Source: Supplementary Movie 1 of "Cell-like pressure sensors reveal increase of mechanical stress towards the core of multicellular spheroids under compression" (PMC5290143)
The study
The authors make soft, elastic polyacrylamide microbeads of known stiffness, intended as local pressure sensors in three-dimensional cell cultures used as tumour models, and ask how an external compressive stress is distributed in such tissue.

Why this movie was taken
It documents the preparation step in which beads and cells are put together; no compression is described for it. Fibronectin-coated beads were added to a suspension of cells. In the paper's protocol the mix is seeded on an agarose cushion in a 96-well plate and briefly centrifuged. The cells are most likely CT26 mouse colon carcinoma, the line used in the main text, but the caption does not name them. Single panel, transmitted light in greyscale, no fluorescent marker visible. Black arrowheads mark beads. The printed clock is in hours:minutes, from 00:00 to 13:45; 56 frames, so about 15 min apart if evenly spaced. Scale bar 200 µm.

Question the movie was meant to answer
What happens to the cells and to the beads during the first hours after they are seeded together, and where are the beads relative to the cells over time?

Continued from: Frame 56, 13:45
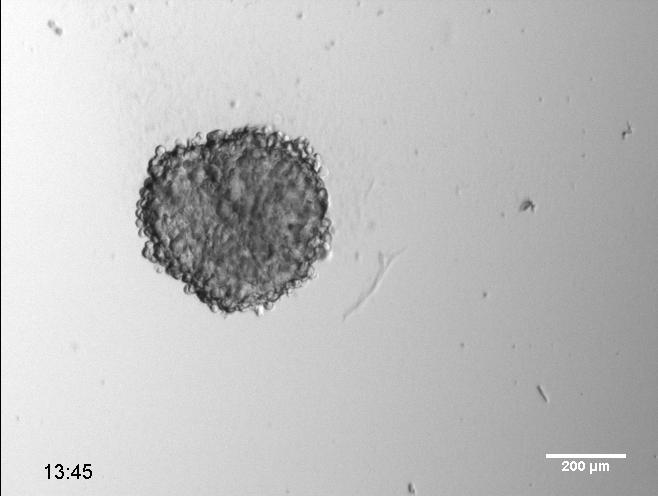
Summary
Cells that cannot grip their substrate hold one another, and their contractile cortices probably pull the contacts tight. At 00:00 round cells, probably CT26, form a loose raft about 1.3 mm wide. By 00:45 they join into chains and clumps, opening gaps, and from 01:00 they contract as one connected sheet. Between 02:00 and 03:45 tension is uneven: weak links tear, holes open and close, and projections are reeled in. From about 04:15 the sheet thickens and folds; the fold's margins seal by 06:00, and a multilayered, still angular aggregate about 0.55 mm across exists by 07:45. Its footprint stops falling by about 09:30. From then to 13:45 the cells mainly smooth the border and blend the folded halves, and the aggregate turns as one body, first one way and, after 12:00, back the other, so it is cohesive but not anchored to the agarose. It ends at about 0.49 by 0.47 mm, still bearing rounded surface cells. The movie shows cohesion, not its molecule. If these are CT26, E-cadherin is an unlikely link, since the line is reported not to express it (PMC11079191). Integrins bridging through fibronectin, which is abundant between CT26 cells in spheroids (PMC8064752), are one candidate. Gravity on a dished gel may have helped the early crowding, and proliferation cannot be judged.

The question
Partly answered. The cells clearly turn from a loose raft into one cohesive aggregate (00:00, 02:00, 03:45, 07:45). The beads start in two places: two nearly touching among the cells and one outside the margin. The outer bead comes inward with the contracting cells, from roughly 460 µm from the clearest central bead at 00:00 to about 130 µm at 03:45, most of it between 02:15 and 03:15. By 04:15 the distance is about 120 µm, so the rims of these roughly 100 µm beads are only about a cell apart, and the sensors gather together rather than spreading through the tissue. The outer bead's covering is reversible: nearly complete at 03:15, partly lost at 03:45, and its rim untraceable at 04:45. No bare bead is left outside from 07:45 to 13:45, so incorporation is much likelier than exclusion. The opaque tissue hides final depth, spacing and complete enclosure.

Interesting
1. The aggregate may remain a flattened disc. About 2,000 cells can be counted at 00:00; at 18-20 µm each they would average only some 35-45 µm thick over the final footprint, thinner than the 100 µm outer bead. Other lines also form discs in the first day and round up by 48 h (PMC6361217). Beads might therefore bulge from the tissue, making their loading uneven. Confidence is low to moderate, since division and packing are unknown and hidden cells would be missed. Light-sheet imaging of fluorescent beads and labelled membranes would test it.

2. A few visible cell contacts seem enough to tow the outer bead, although coverage later slips (02:00-03:45). Strong local attachment with little friction on agarose could explain this; flow could contribute. Confidence is moderate. Compare uncoated beads, integrin-blocking antibodies and myosin inhibition, tracking each bead against neighbouring cells.

3. The folded sheet seals its border by 06:00-07:45, yet an internal crease persists until at least 13:30. Surface rounding may thus outpace internal mixing, leaving the tissue mechanically uneven. Confidence is moderate, because a crease may reflect thickness alone. Labelling the two halves differently and imaging in depth would show whether cells mix.

